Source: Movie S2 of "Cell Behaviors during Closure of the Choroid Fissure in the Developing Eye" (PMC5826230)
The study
The authors use 3D and 4D confocal imaging of living zebrafish embryos to describe the cells lining the choroid fissure, a transient opening along the ventral retina and optic stalk, during the period when it normally closes.

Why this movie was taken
It follows individual cells lining the fissure, to learn about their fate. The embryo was injected with RNA encoding H2B:RFP (red, nuclei) and Pard3:GFP (green, a protein the paper uses as an apical marker). No mutation or drug treatment is mentioned. White dots are manual tracking marks on individual nuclei, shown only while a nucleus could be followed with confidence. Single panel, about 103 frames, from 38 to 50 hours post-fertilization (hpf); the frame interval is not stated for this movie (generally 5-20 min in the methods). No clock is printed. Scale bar 10 µm. The orientation of the view is not stated for this movie.

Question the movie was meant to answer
Where do the nuclei of cells lining the fissure go over time, if anywhere, and how does the Pard3 label change, if at all?

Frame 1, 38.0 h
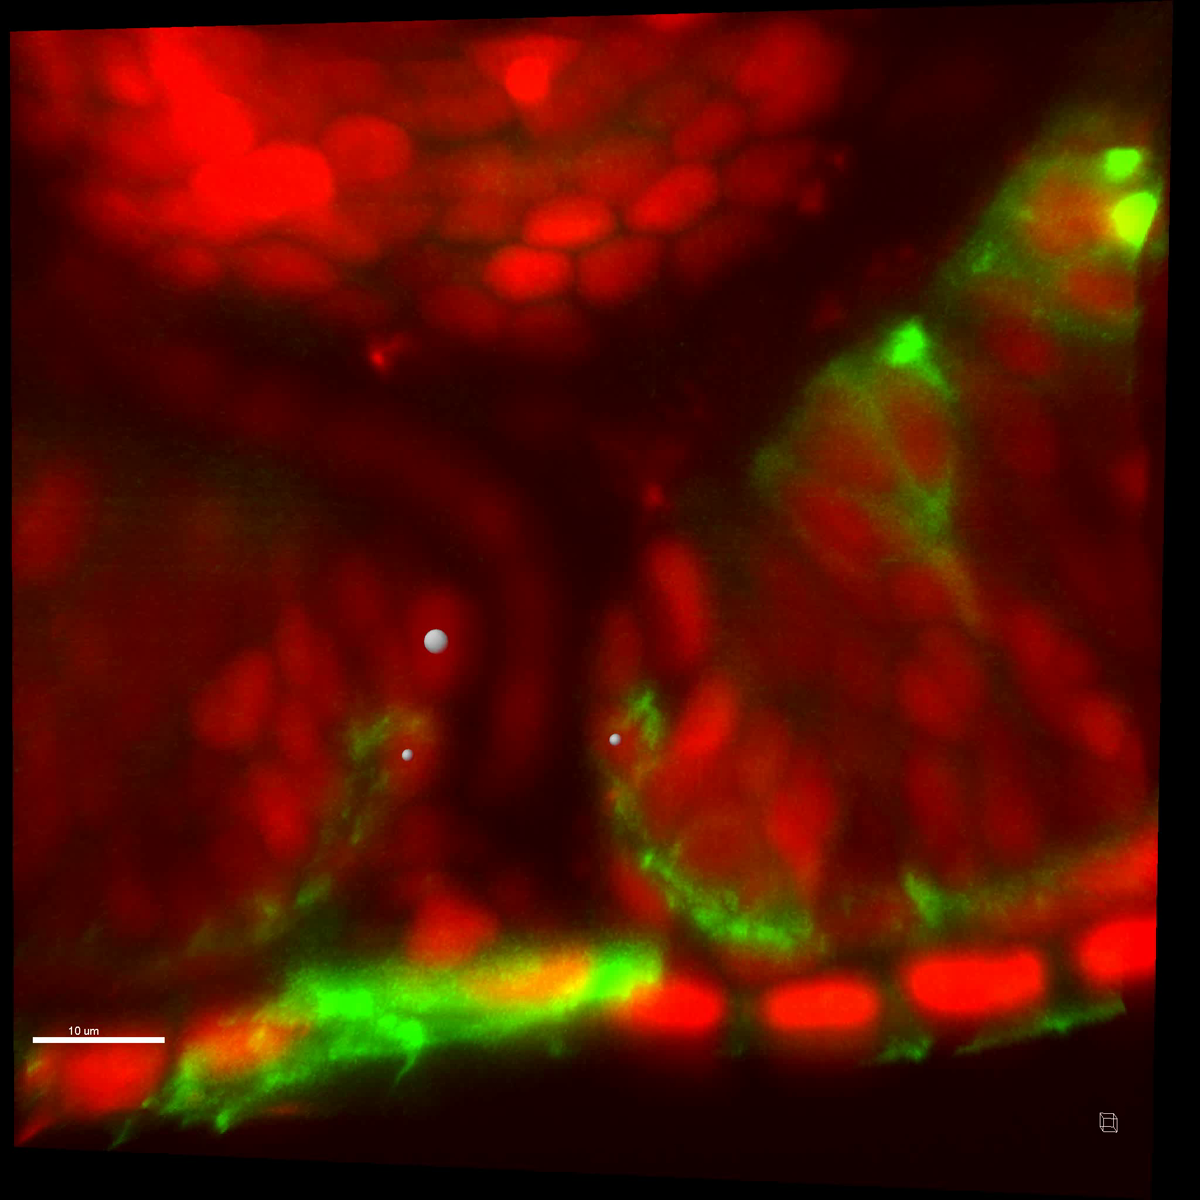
The choroid fissure is a temporary gap in the ventral optic cup, flanked by two retinal lips that must meet and join to make a continuous cup. Here the lens, a rounded cluster of nuclei, lies on one side of the retina and the flattened skin epithelium on the other; the fissure runs between the two lips.

The optic cup is a folded epithelium. Neural retina has its basal surface toward the lens and its apical surface toward the pigmented epithelium, and at each lip the two layers are continuous. Pard3 marks this buried apical face: it follows the outer side of the retina and curves up into each lip, ending near the fold. Its brightest signal, in skin, and the labelled retinal clusters probably reflect uneven RNA inheritance.

At 38 hpf the fissure is open; the lower tracked nuclei on its two lips lie about 16 µm apart. Dim nuclei form a dark-edged column that runs beneath the lens and bends down into the gap. This is probably a hyaloid vessel, which in zebrafish enters the eye through the fissure (PMC7215994); mesenchyme may accompany it. Three lip nuclei are tracked, two on one side and one on the other. The lower pair sits between Pard3 and the gap, so these cells probably line the fissure at the fold. Tracking will test whether such cells stay at the margin or move into either layer, and whether their apical domain reorganizes.

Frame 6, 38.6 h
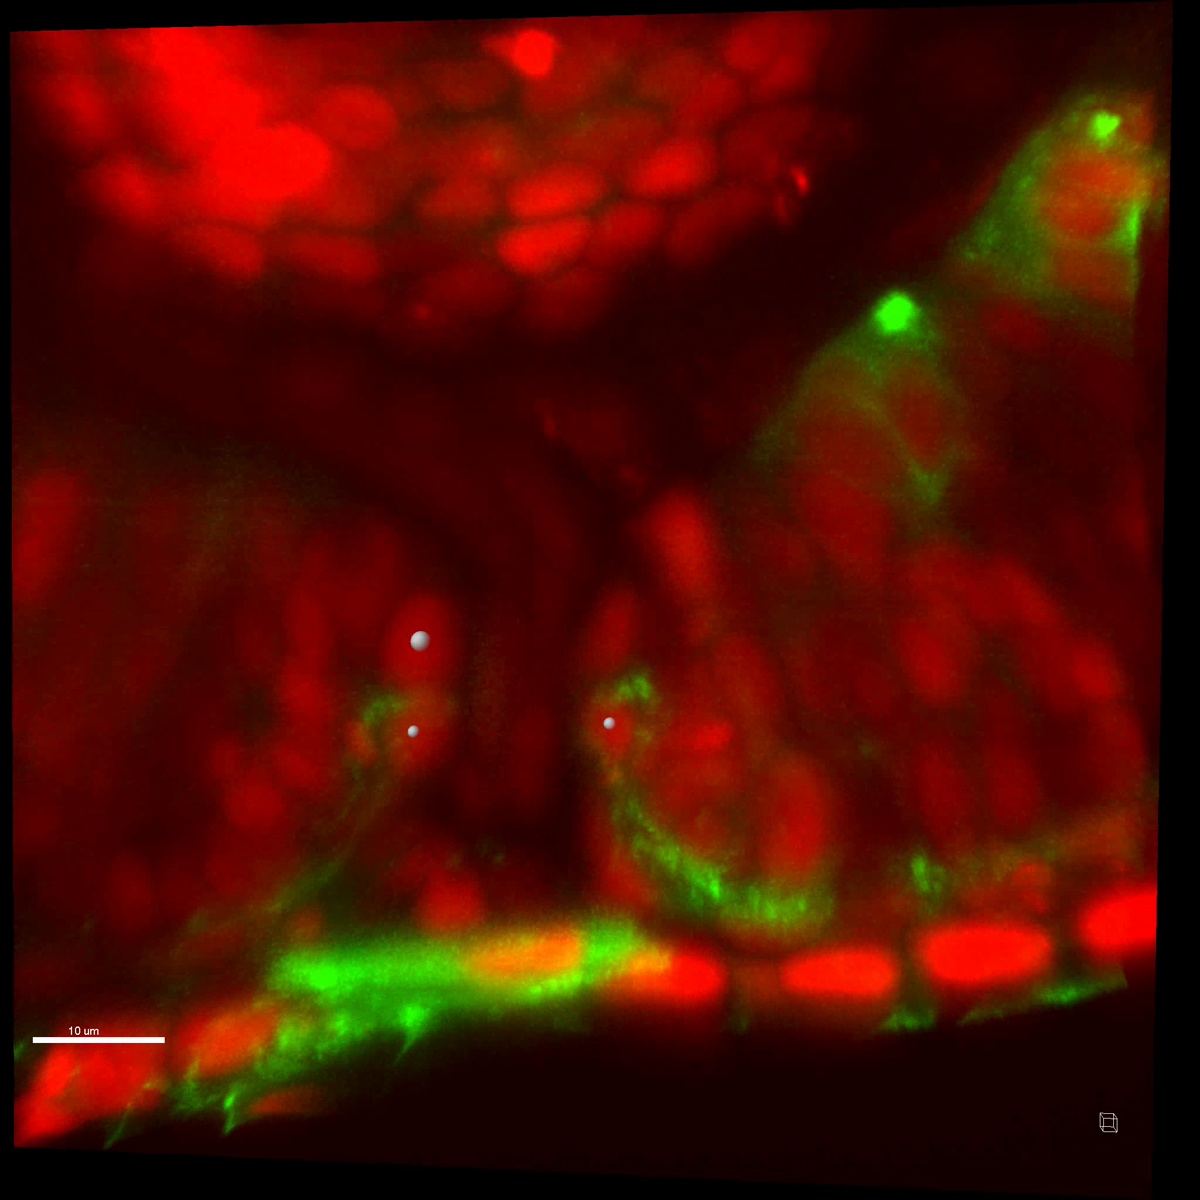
The fissure stays open, and the tracked cells hold their place at the margins. The lower nuclei on the two lips are only about 1 µm closer than before, too little to call closure. Lens and skin shift together, so most of the apparent movement is whole-tissue drift. Against that drift, the upper nucleus slips roughly 2 µm toward its lower neighbour; crowding or nuclear movement within an elongated cell could do this.

The clearest change is a probable division in an untracked cell on the retinal side of Pard3. Its elongated nucleus becomes compact, then a bright bar 6–7 µm long beside the apical face at 38.2–38.4 h, resembling a metaphase plate. At 38.5 h the bar is replaced by two compact bodies about 6 µm apart, one bright and one faint, separated at right angles to the bar as daughter chromatin should be. The faint one lies lensward, probably at a slightly different depth. Retinal progenitors are known to divide apically, so cells close to the fissure are still cycling.

Pard3 still ends in a hook beside the lower tracked nucleus on each lip, so the apical domain persists at the fold.

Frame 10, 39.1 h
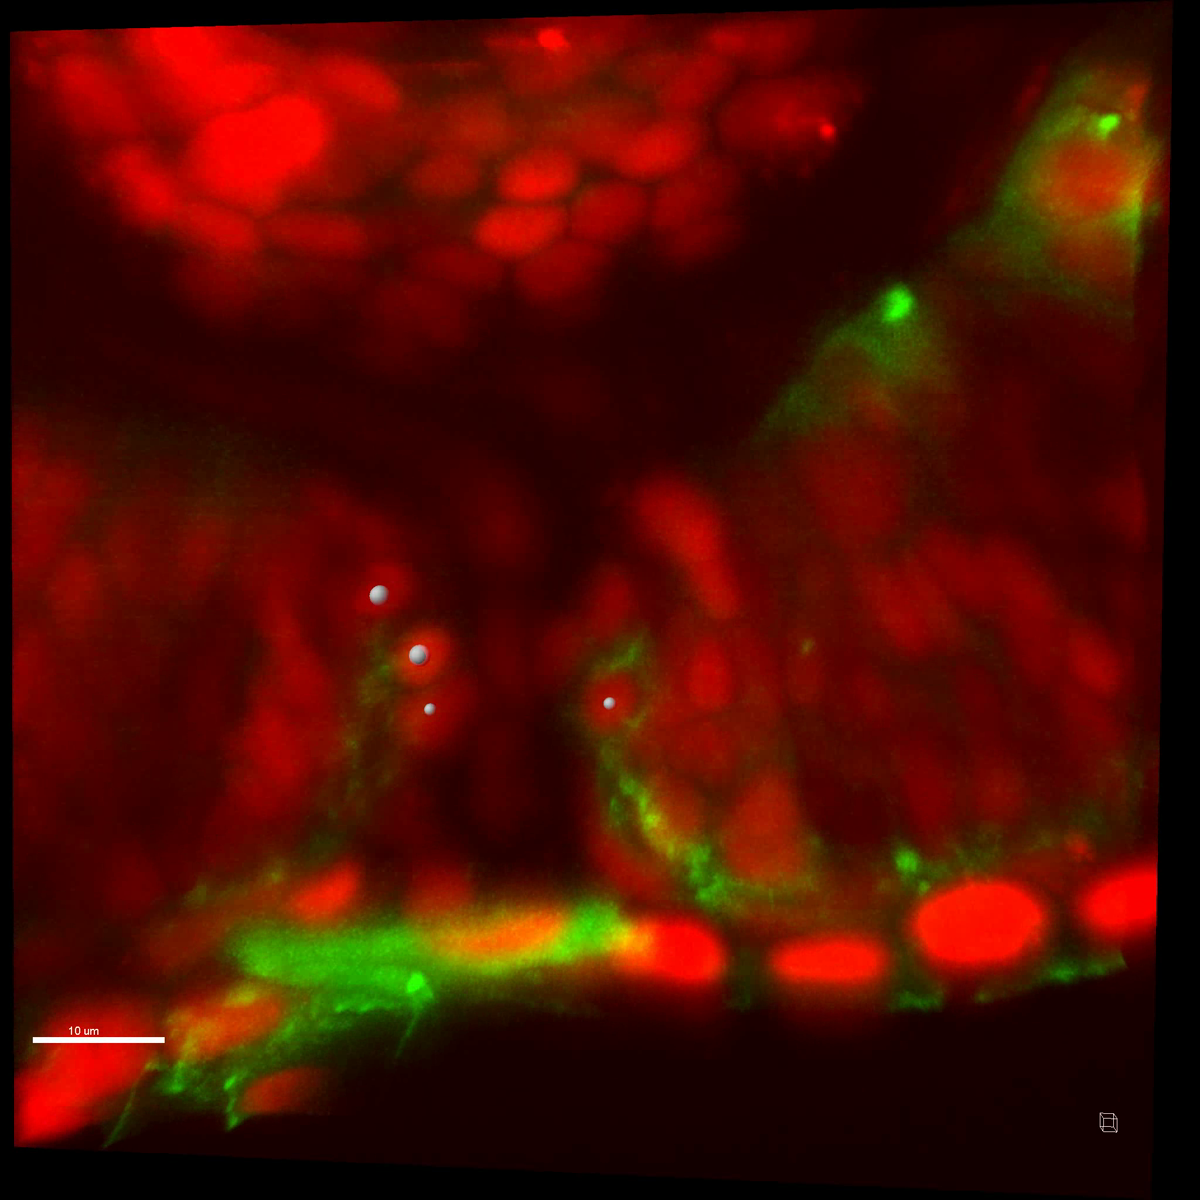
A lip cell on the tracked-pair side probably divides here, so the margin is still proliferating while the fissure is open. Its upper tracked nucleus changes from an elongated oval to a bright sphere about 7 µm across by 38.8–38.9 h. At 39.1 h two smaller tracked nuclei lie about 5 µm apart in its place, the lower one bright and compact, as expected of condensed daughter chromatin. No metaphase plate was caught, but rounding followed by a smaller pair argues against a neighbour merely entering the plane. The pair left by the earlier retinal division on the opposite side is also plain by 38.7 h, when both bodies are bright and about 8 µm apart.

The lip cell rounds beside the tip of the Pard3 domain, so its earlier slip toward this site was probably pre-mitotic nuclear movement toward the apical surface. One daughter lies at the gap and the other deeper toward the lens, offering a test of whether siblings share a fate.

On the opposite lip, a slender nucleus lensward of the tracked one stretches into the gap from 38.8 h, toward the vessel column; these cells may be first to reach across. The lower nuclei are now about 13.5 µm apart, down from about 15 µm, a small net approach. Pard3 on the dividing lip dims from a hook to a streak, perhaps through mitotic remodelling or a focus shift; opposite, it still hooks around the tracked nucleus.

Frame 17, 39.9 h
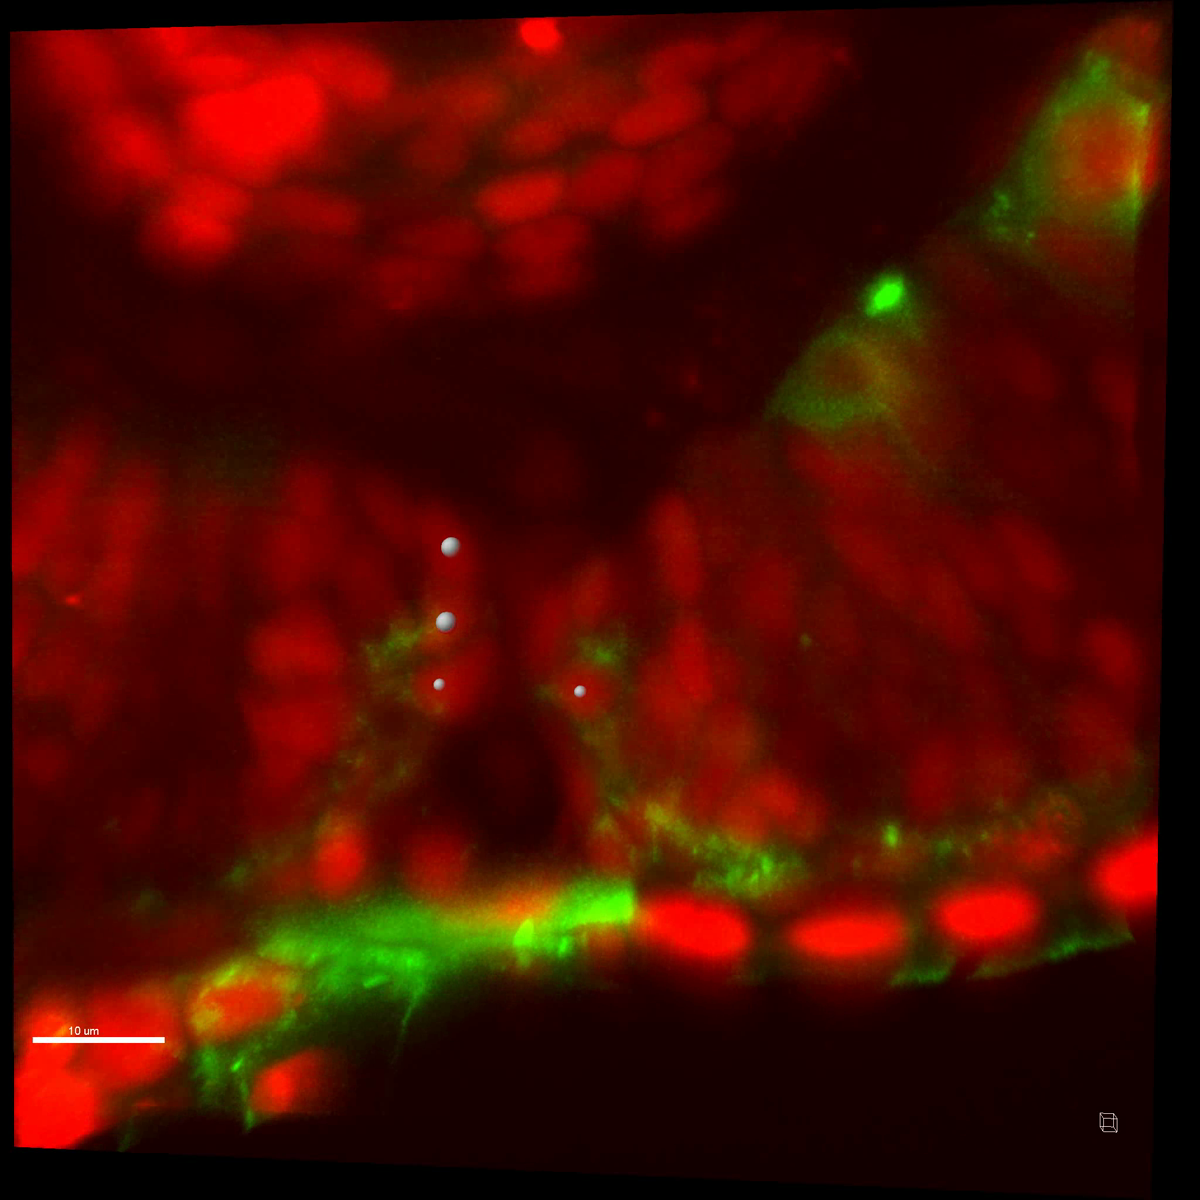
The two lips begin to meet, with cells on the gap's lens side closing the opening first and pinching off the vessel between them. At 39.1 h dim vessel nuclei still filled the gap from the vitreous side to the skin side; by 39.8–39.9 h the column is interrupted where the lips come together, leaving one part beneath the lens and a rounded, dark profile with dim contents nearer the skin. In other zebrafish work the margins make first contact over the hyaloid vein, and that vessel segment ends up below the optic cup (PMC7215994); the rounded profile is probably the same vessel.

The lower tracked nuclei go from about 13.5 to 10.5 µm apart, mostly between 39.2 and 39.6 h, and then hold. Relative to tissue drift, the single tracked cell's lip does most of the moving. A dim seam still runs between the lips, so this is not yet fusion.

The probable siblings both take up places along the margin. The deeper one swings several micrometres toward the gap, fastest just after division, so the pair and the lower tracked cell now form a column lining the fissure. Post-mitotic elongation and reinsertion into the crowded epithelium could drive this, so sibling fates have not visibly diverged.

Pard3 again curves up behind the siblings, so its earlier faintness was temporary. On the opposite lip it looks patchier, but a focus change cannot be excluded.

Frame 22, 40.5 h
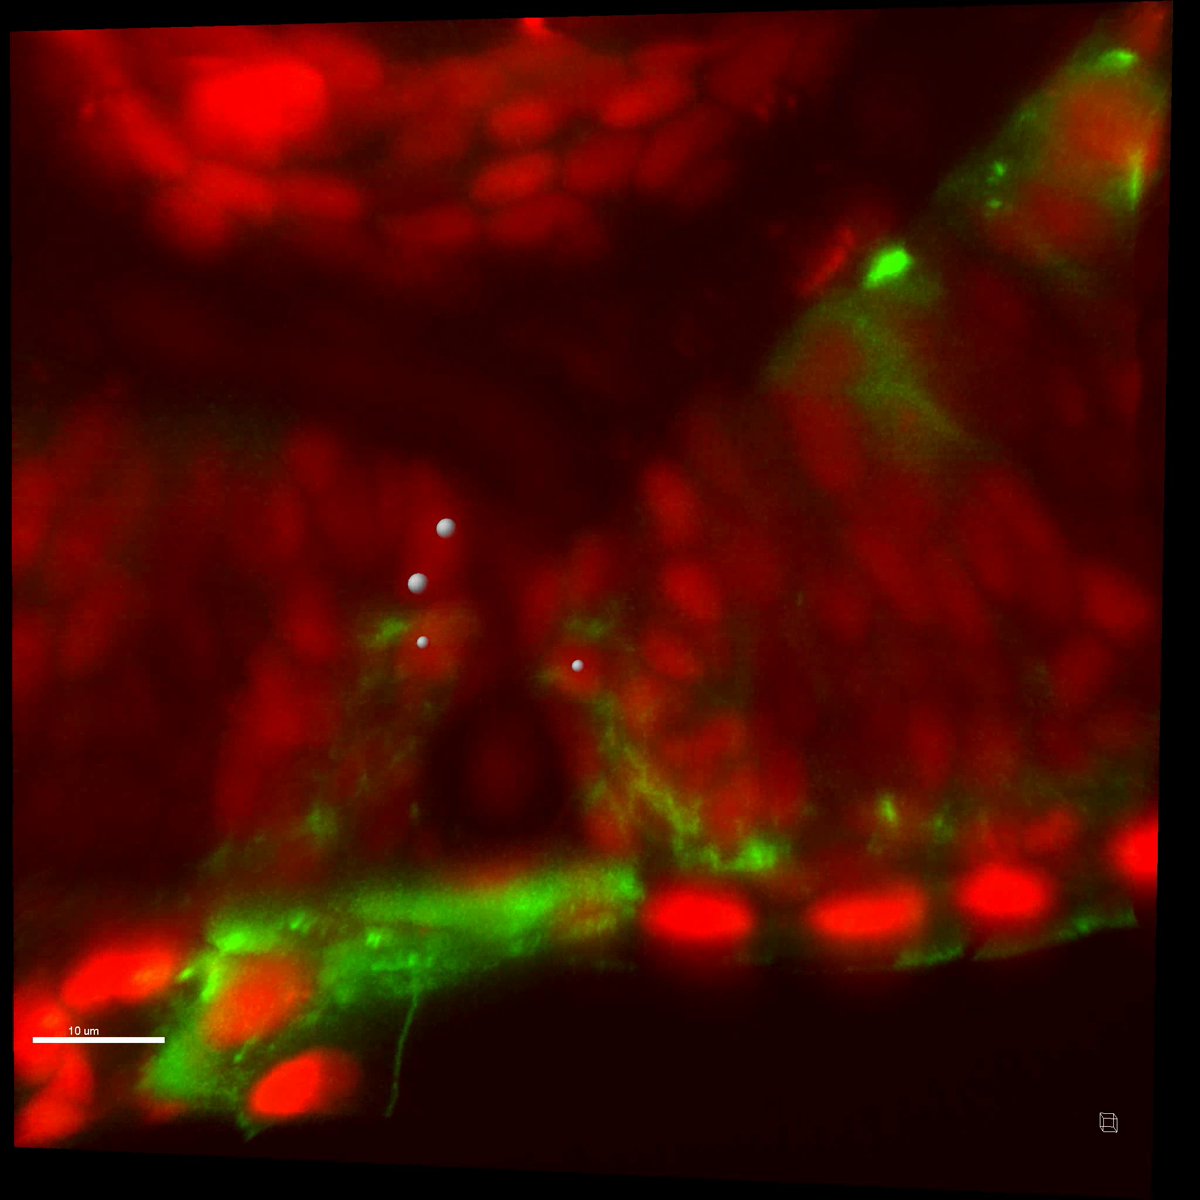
Closure does not advance between the tracked cells in this interval. The lower tracked nuclei separate slightly, from about 10.5 to 12 µm, so the earlier approach was partly reversible, and a dim seam still divides the lips.

The margin cells instead rearrange within the sibling-side lip. The sibling nearer the lens mostly follows tissue drift. The other slips about 2 µm away from the gap, mainly between 40.1 and 40.4 h, and also toward the lens, ending just lensward of the Pard3 tip; the lower tracked nucleus then follows it lensward. Crowding after division or nuclear movement within elongated cells could explain this. A move into neural retina is possible, but too small to establish fate.

Pard3 still ends behind these nuclei, while on the opposite lip it reads as a more continuous band from hook to outer retina. That weakens any idea of apical disassembly there.

Near the skin, the rounded profile keeps its dark interior, but the dim body inside changes shape and brightness from frame to frame while neighbouring retinal nuclei stay recognizable. This fits blood cells passing through a vessel lumen better than a resident cell plugging the fissure.

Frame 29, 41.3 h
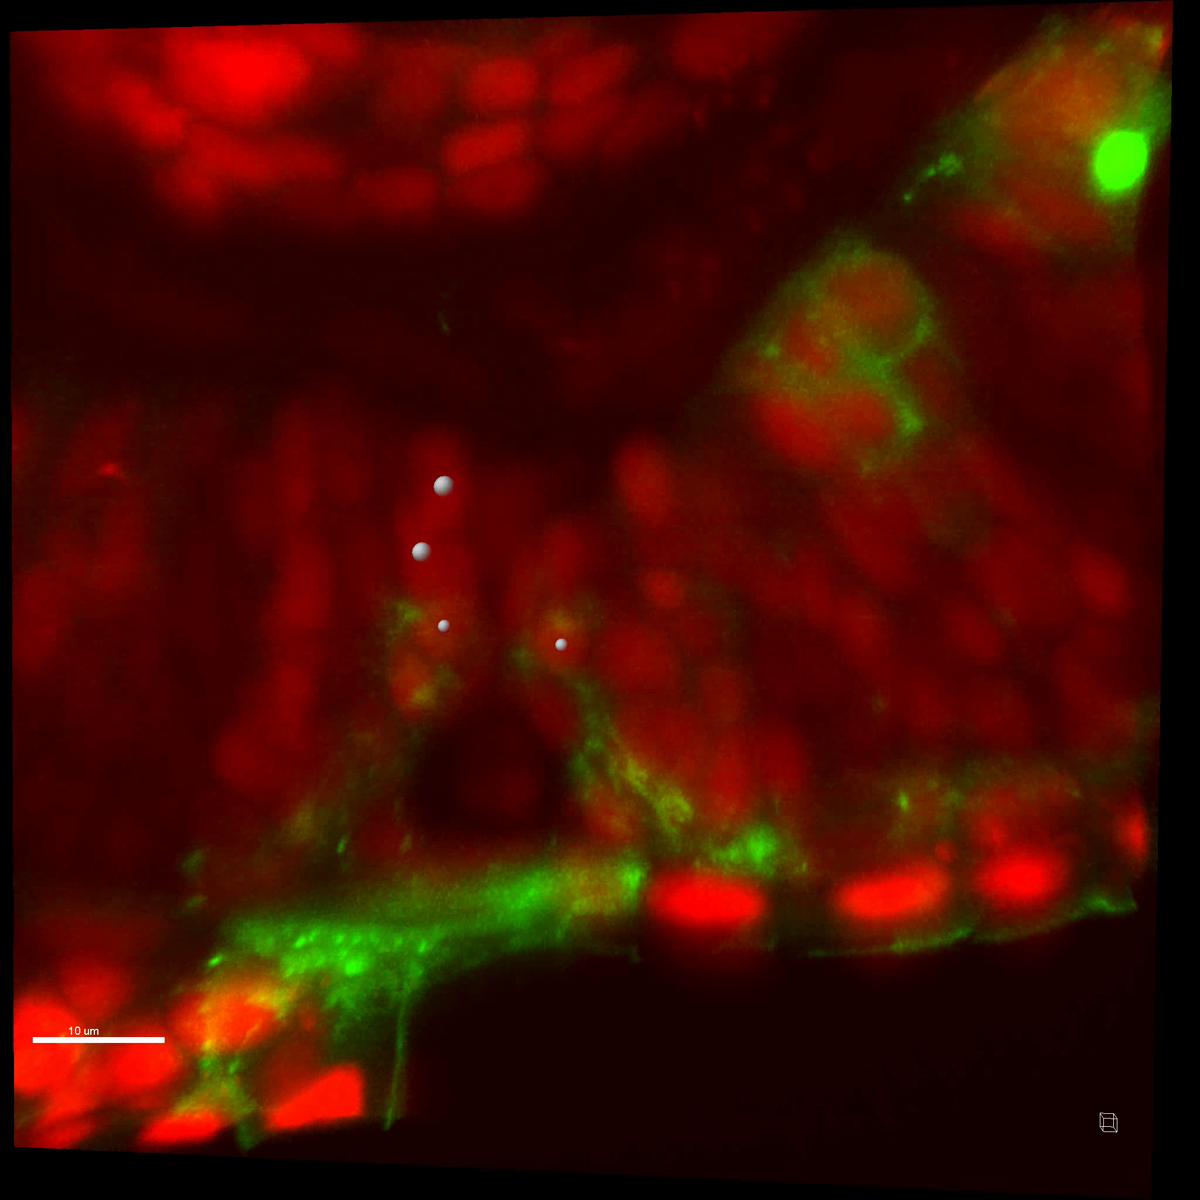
The lips resume their approach and this time mostly hold it. The lower tracked nuclei close from about 12 to 9.5–10 µm between 40.5 and 40.6 h, then fluctuate and end near 9 µm. Both move gapward, whereas the earlier step came mainly from one lip. Lensward of the Pard3 tips the seam is also filling with nuclei: its nuclear signal rises from about half to two thirds or more of that in the flanking lips. A dark seam remains between the Pard3 ends, so closure is proceeding from the lens side outward and fusion is not evident. The vessel stays on the skinward side, out of the way of the meeting cells.

The siblings stay stacked along the margin. Their spacing drops briefly at 41.2 h but returns to about 5 µm, so this is no lasting rearrangement.

From about 40.8 h, a small untracked nucleus, with Pard3 at its skinward end, becomes distinct beside the lower nucleus on the sibling-side lip. It may have moved in from another depth. On the opposite lip, some Pard3 now lies at the gap-facing side of the tracked nucleus, perhaps because the fold is turning inward. The apical domain thus shifts locally but persists near both margins.

